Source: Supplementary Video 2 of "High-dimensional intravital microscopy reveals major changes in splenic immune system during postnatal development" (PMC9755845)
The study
The authors set up seven-channel confocal microscopy in living, anaesthetised C57BL/6 mice, using injected fluorescent antibodies, to study spleen immune cells at different ages after birth and during malaria infection.

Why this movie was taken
It belongs to the part where leukocytes in the adult spleen are filmed and tracked to measure displacement and speed. The mouse is 8 weeks old; no infection is mentioned for this movie. Antibody colours: CD31, endothelial cells (blue); F4/80, macrophages (green); Ly6C, monocytes (red; also found on macrophages); Ly6G, neutrophils (purple); CD19, B cells (white); NK1.1, NK cells (orange); CD3e, T cells (magenta). NKT cells carry both NK1.1 and CD3e. Single merged panel, 91 frames, about 30 s apart, about 45 min by the printed clock. Scale bar 110 µm. Whether frames are single planes or projections is not stated.

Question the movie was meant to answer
Do the different immune cell types in the adult spleen move, and how do their paths and speeds compare?

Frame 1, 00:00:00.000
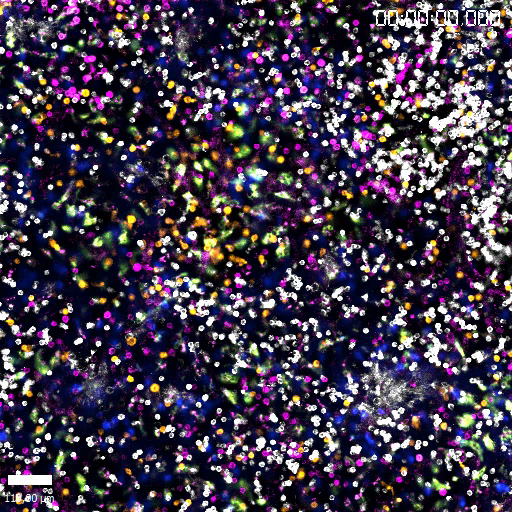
The spleen filters blood and hosts immune responses. In mice, arterial blood empties into the red pulp, where F4/80-positive macrophages clear aged red cells and particles, then drains through venous sinuses. Lymphocytes leave this blood for the white pulp, where T and B cells occupy separate zones. Imaging in a live animal asks how each population travels: whether it is carried by blood, crawls, or stays put.

At the start, this uninfected adult spleen is densely populated, and B cells are the most conspicuous population. CD19 outlines many as separate rings, as expected for a surface antigen on round lymphocytes. They are scattered throughout but crowd together on one side, with small groups of T cells nearby. This could be the edge of a follicle or marginal zone, although other work found that even two-photon imaging through the capsule reaches mainly red pulp (PMC13721799). Elsewhere, irregular, branched F4/80-positive macrophages cluster among many round NK1.1-positive cells, which fits red pulp. CD31 is patchy, so vessels are hard to trace, but a straight, almost cell-free strip of grainy CD3e or Ly6G signal runs beside the B-cell crowd, possibly a blood channel. Hazy CD19 patches without cell outlines could be out-of-focus cells or trapped antibody. One frame cannot show motility; round lymphocytes could be resting, or carried passively.

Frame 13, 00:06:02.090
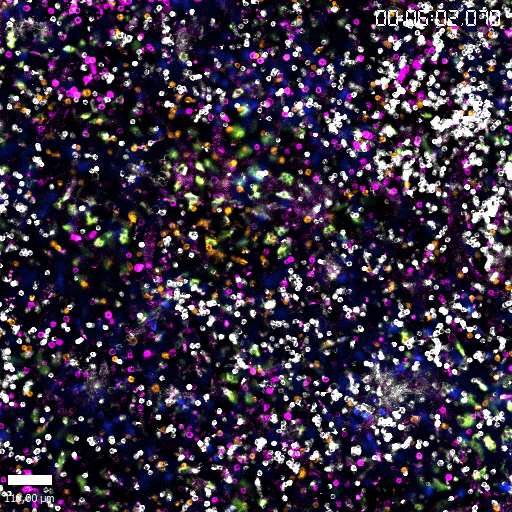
Over these six minutes the tissue framework stays put while some lymphocytes reposition within it. Branched F4/80-positive macrophages remain at the same sites, as expected for red-pulp macrophages anchored in the stroma, and their stability means whole-tissue drift is small. The dense B-cell groups also persist, although individual CD19 rings within and around them shift, so retention in the compartment does not mean every cell is immobile.

T cells change more visibly: some groups keep their positions, but several bright CD3e-positive cells now sit beside two macrophages where only a faint one was evident before. They may have crawled in, arrived with blood or moved into focus; identity is too uncertain in this crowd to assign speeds.

Many NK1.1-positive cells look dimmer without leaving, so bleaching is likelier than NK-cell loss. A grainy CD3e or Ly6G signal strengthens among the macrophages. Part of it lies in straight, branching strips that keep their place, which fits blood channels carrying labelled cells too fast to be resolved; without cell outlines, it cannot be called neutrophil recruitment.

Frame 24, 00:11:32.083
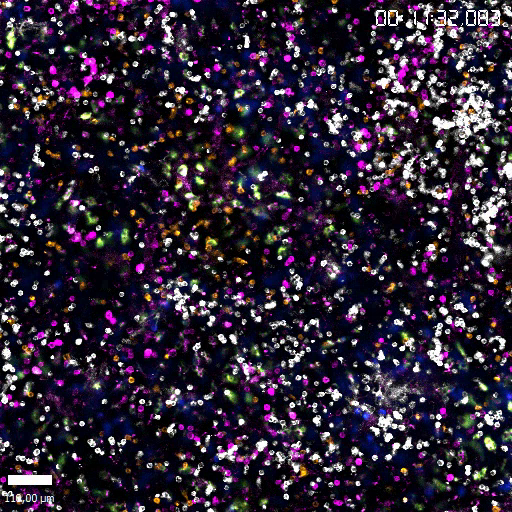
Two behaviours now coexist: many lymphocytes stay at their sites, while fewer rearrange at B-cell borders. Several bright T cells away from the B-cell crowd remain within about a cell diameter for five and a half minutes. Lymph-node T cells average over 10 µm per minute (PMC4865483), but in the splenic red pulp other work found most T cells rounded and almost stationary (PMC7237890). Such rest is therefore expected here and need not mean a special contact. NK1.1-positive cells beside the fixed F4/80-positive macrophages also largely persist.

The densest B-cell cluster stays in place, but its neighbour gradually opens up, with CD19 rings fainter and sparser and NK1.1-positive cells more visible among them. Most of this follows a tissue-wide CD19 loss, so bleaching or a slight focus shift explains it better than B cells crawling apart. A bright, briefly elongated T cell also becomes evident at this border about a minute before the end and remains; its route is not resolved.

The CD3e or Ly6G haze among the macrophages fluctuated and faded in places, which weakens any reading of it as neutrophil accumulation, while its straight, branching strips persist, as expected for blood channels. General dimming of F4/80 and CD31 without displacement again suggests signal loss.

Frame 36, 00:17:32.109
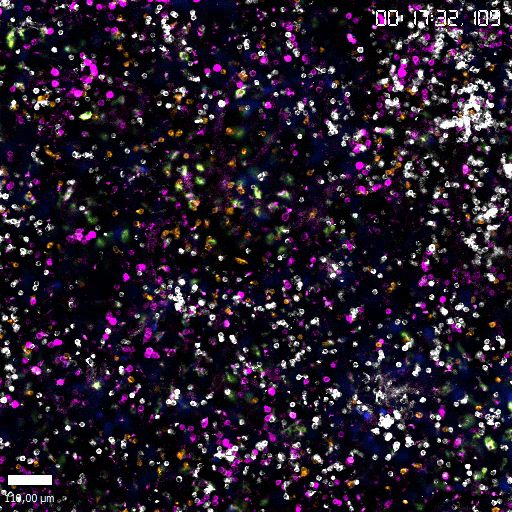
T cells now split most clearly into a settled majority and a few crawlers that follow fixed routes. The bright group beside two F4/80-positive macrophages keeps its place, as do several at the B-cell border, for six more minutes, which favours prolonged arrest or confinement over passing contact. In the gap beside the densest B-cell cluster, by contrast, the bright T cell seen earlier advances along the edge of the grainy CD3e or Ly6G strip, covering roughly 50 µm in the last four minutes, about 12 µm per minute. Among the macrophages, a second small CD3e-positive cell travels along another such strip, about 80 µm in six minutes. That pace fits active crawling and is far too slow for free transport in blood. If the strips are blood channels, these cells are probably crawling on or beside vessel walls; in other work, splenic T cells migrate along perivascular tracks while most in the red pulp rest (PMC7237890).

The neighbouring B-cell group keeps thinning faster than CD19 dims elsewhere, and CD19 rings become sparser along the tissue edge. B cells may be dispersing, but F4/80 signal reappearing at that border suggests a local focus shift contributes. NK1.1-positive cells among the macrophages mostly hold position, including one elongated cell, so they show little net displacement.

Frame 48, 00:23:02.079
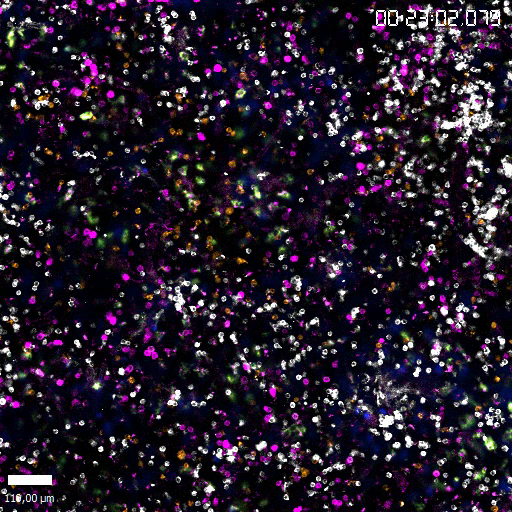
T cells that looked settled are now partly mobile, so their pauses appear temporary. The bright group beside the two F4/80-positive macrophages held for about three minutes, an elongated T cell reached it from a macrophage nearby, and it then shrank around 22 min. Its brightest member and both macrophages stayed. The other T cells probably detached and crawled away or changed depth, while those at the B-cell border kept their sites. The T cell in the gap beside the densest B-cell cluster barely shifted, then faded within about three minutes, as expected if it left the focal plane. Another appeared at the cluster's edge for only a minute or so, so such short tracks will undersample mobile cells.

B cells farther along this border look like a tighter strand. However, bright CD19 signal recovers by about a third across the whole tissue between about 17 and 21 min, with smaller rises in F4/80 and CD31 but not NK1.1 or CD3e. A change in depth or signal therefore explains the strand better than B cells drawing together, and shows that the earlier thinning was not all dispersal. A narrow grainy CD3e or Ly6G strip strengthens along the gap, probably blurred cells in a blood channel, although CD31 does not outline a vessel. Most NK1.1-positive cells still show little net displacement.

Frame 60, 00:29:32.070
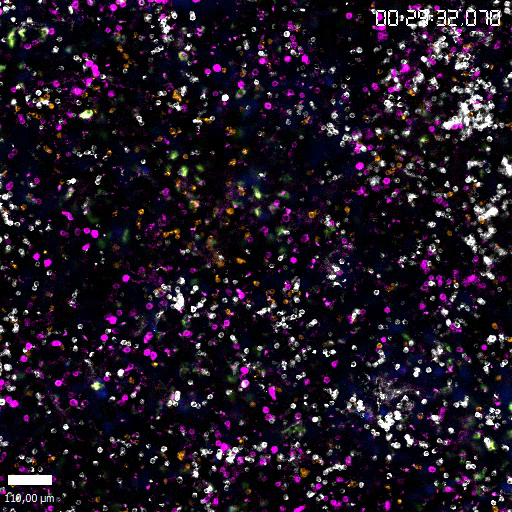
A T cell leaves the resting group beside the two F4/80-positive macrophages, showing directly that a pause can end in crawling. It elongates and advances about 34 µm in the last three minutes, roughly 11 µm per minute, while the group's brightest member stays. At the dense B-cell border, several bright CD3e-positive cells appear beside the B-cell strand about three minutes in, and one is briefly elongated, a shape that fits crawling; they crawled in or rose into focus, since their routes are not continuous. Inside the grainy strip along the gap, one bright T cell appears in a single frame and is gone in the next, as expected for a cell carried in blood. Nearby, one large, bright T cell holds its place throughout.

Beside the densest B-cell cluster, a branched F4/80-positive phagocyte becomes brighter, and an elongated T cell lies against it for about a minute around 27 min.

The B-cell strand stays compact for most of the interval, then breaks into smaller groups near the end. Because CD19 rings thin across the tissue at the same time, signal loss or a focus change may explain part of this. The densest B-cell cluster remains anchored. F4/80 and CD31 dim further elsewhere without clear displacement, and most NK1.1-positive cells stay near the same macrophages.

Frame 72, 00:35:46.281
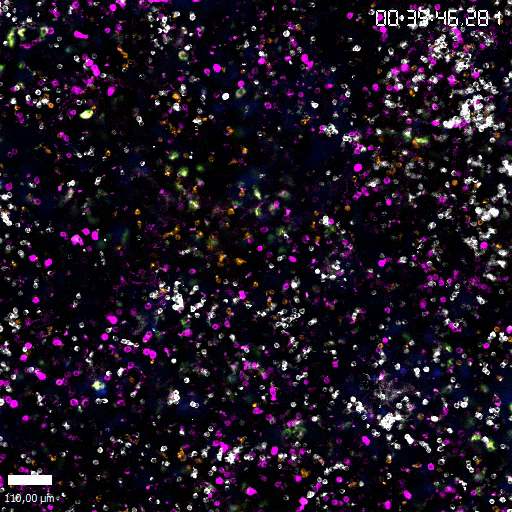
The F4/80-positive phagocyte beside the densest B-cell cluster becomes more prominent without changing site. It brightens briefly near the start and again near the end, when it is an elongated, branched profile. Because other F4/80-positive cells do not brighten comparably, process extension or a local depth change is likelier than arrival of a new cell. From about 31 min an NK1.1-positive cell settles against its side and stays there to the end of the interval, a longer pairing than the T-cell one: a compact CD3e-positive cell touches the phagocyte early, gives way to grainy haze over the next two minutes, then disappears. That fits a T cell passing out of focus; uptake of labelled material is possible, but nothing is seen inside the macrophage, and what the NK1.1-positive contact does is not shown.

T cells mostly rest. The large bright T cell still holds its place, and so do two smaller neighbours about 50 µm apart. Another T cell becomes bright beside the B-cell strand from about 31 min and then stays. The elongated cell that left the resting group finishes its advance, about 47 µm in four minutes overall, then stops and fades within about two minutes.

The densest B-cell cluster stays anchored.

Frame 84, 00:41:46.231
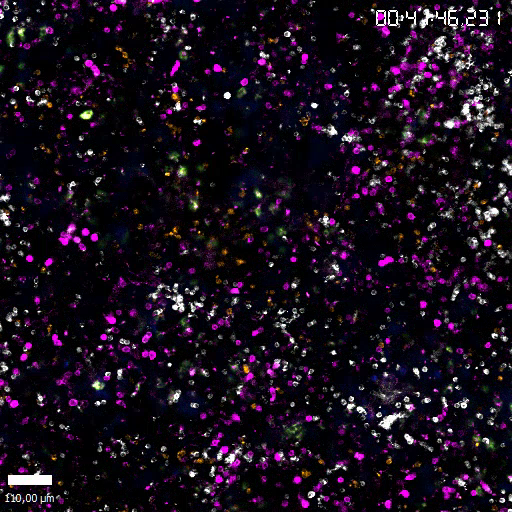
T cells refill a resting site that had partly emptied earlier. The loose T-cell group beside the two now faint F4/80-positive macrophages, where T cells rested and then dispersed around 22 min, grows from about five cells to seven or eight. Its brightest member has not moved, and the additions become evident mainly around 37 to 40 min and remain. Repeated stopping at one place fits a local niche or confined space more than chance, though cells could also rise into focus, and nothing here shows they are responding to antigen. Elsewhere, a newly evident elongated T cell has a shape that fits crawling.

The large bright T cell at the B-cell border shifts by less than its own diameter, and a neighbour seen by 38:46 also stays nearby.

The prominence of the F4/80-positive phagocyte was temporary: its profile shortens and fades in place, consistent with process retraction or a depth change. The NK1.1-positive cell leaves its side by about 40 min. A hazy CD3e-positive signal overlaps it around 41 min and is largely gone within a minute. This second brief overlap fits passing T cells better than uptake, though contact is unproven.

The densest B-cell cluster remains anchored, while CD3e-positive cells become more conspicuous among the looser B cells beside it.

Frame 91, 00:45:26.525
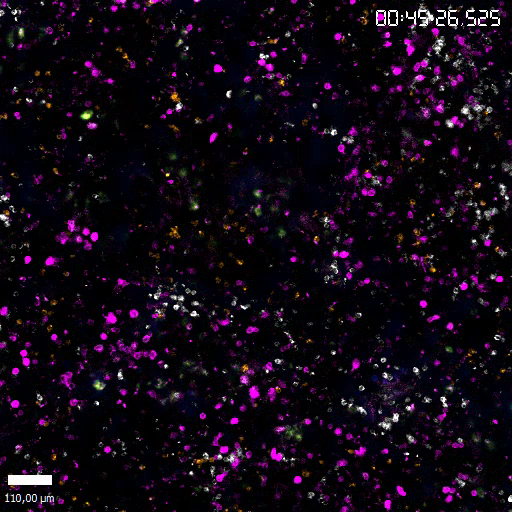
T cells still show the two behaviours to the end of the movie. In open tissue away from the dense B cells, an elongated T cell can be followed through these frames. It advances about 40 µm in 3.7 min, roughly 12 µm per minute, which matches the earlier crawling estimates and again argues against free carriage by blood. Meanwhile, the loose T-cell group largely holds together, supporting arrest or confinement. An adjacent pair at the B-cell border also stays put, whereas the large T cell beside it finally loses brightness in place, probably by changing depth.

At the edge of the densest B-cell cluster, a T cell seen before brightens within the first minute and remains beside CD19-positive cells, and another compact T cell rests against the fading F4/80-positive phagocyte for the last three minutes; antigen-specific contact cannot be inferred for either. The cluster keeps its site while bright CD19 signal across the tissue falls by about two thirds. CD3e hardly changes, so bleaching or other label-specific loss is likelier than emigration. An elongated T cell elsewhere vanishes in one step soon after 41:46, so a small depth change may add to it. Other macrophages and most NK1.1-positive cells show little displacement. Neutrophil and monocyte motility remains unresolved in this merge.

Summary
The spleen holds stationary cells and a few moving lymphocytes side by side, so blood-borne cells can be filtered and immune cells can meet. Over 45 minutes, most F4/80-positive macrophages, probably anchored in red-pulp stroma, kept their sites, and so did most NK1.1-positive cells. The densest B-cell cluster stayed put, while looser B cells beside it thinned (6–30 min).

Most T cells also rested, as others found in the splenic red pulp (PMC7237890). A few crawled at about 11–12 µm per minute: two along fixed, grainy, branching strips (10–18 min), one out of a resting group (26–30 min) and one in open tissue (42–45 min). The resting group beside two macrophages shrank around 22 min and refilled at the same site around 37–40 min. One phagocyte, visible in place since about 16 min, became prominent after 30 min and later faded.

CD19, NK1.1, F4/80 and CD31 signals all declined, with partial recoveries of CD19, F4/80 and CD31 near 17–21 and 33–36 min, whereas CD3e changed little. T cells therefore stand out late by contrast. Bleaching and depth change probably explain much of this, so fewer visible cells need not mean emigration.

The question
The movie answers this partly. In automatic tracks lasting at least about 4.5 minutes, the median five-minute displacement was about 2.5 µm for each of the four classes that could be separated, close to the position error. They differ in the rare crawlers: sustained directed runs of at least 25 µm in four minutes occurred in 11 of 450 T-cell tracks, 11 of 1,279 B-cell tracks, 2 of 331 NK1.1 tracks and none of 164 macrophage tracks. Apparent ranking: T cells most often mobile, B cells and NK1.1-positive cells less, macrophages least. Published imaging of the splenic white pulp likewise found T cells faster than B cells (PMC13721799). Tracks break when cells fade, change depth or touch, so fast cells are under-counted. Neutrophils, monocytes and NKT cells could not be separated reliably.

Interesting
1. The grainy CD3e or Ly6G signal forms straight, branching strips about 30–40 µm wide that keep their place over the first 20 minutes, and two T cells crawled along them (10–18 min). They may be blood channels with cells flowing too fast to resolve, which a T cell seen in only one frame inside a strip (27 min) supports, or stroma holding antibody. I am confident of the strips, moderately of the blood reading. Injected plasma tracer with faster imaging would test it.

2. T cells repeatedly stop at one site beside two macrophages: they gather by 6–11 min, partly disperse around 22 min and refill by 40 min, around one cell that stays throughout. A stromal or antigen-presenting niche could hold them, but anti-CD3e can itself signal and alter motility. Confidence in the shared site is high, in the cause low. Reporter T cells with and without anti-CD3e, plus dendritic-cell and calcium reporters, would separate these.

3. A hazy, radiating CD19-positive patch stays at one site away from the main B-cell crowd, fading from 0 to 45 min. It may be antibody or B-cell membrane held on a branched cell, or out-of-focus B cells. Persistence is certain, identity is not. Isotype controls, z-stacks and stromal or dendritic-cell staining would test it.

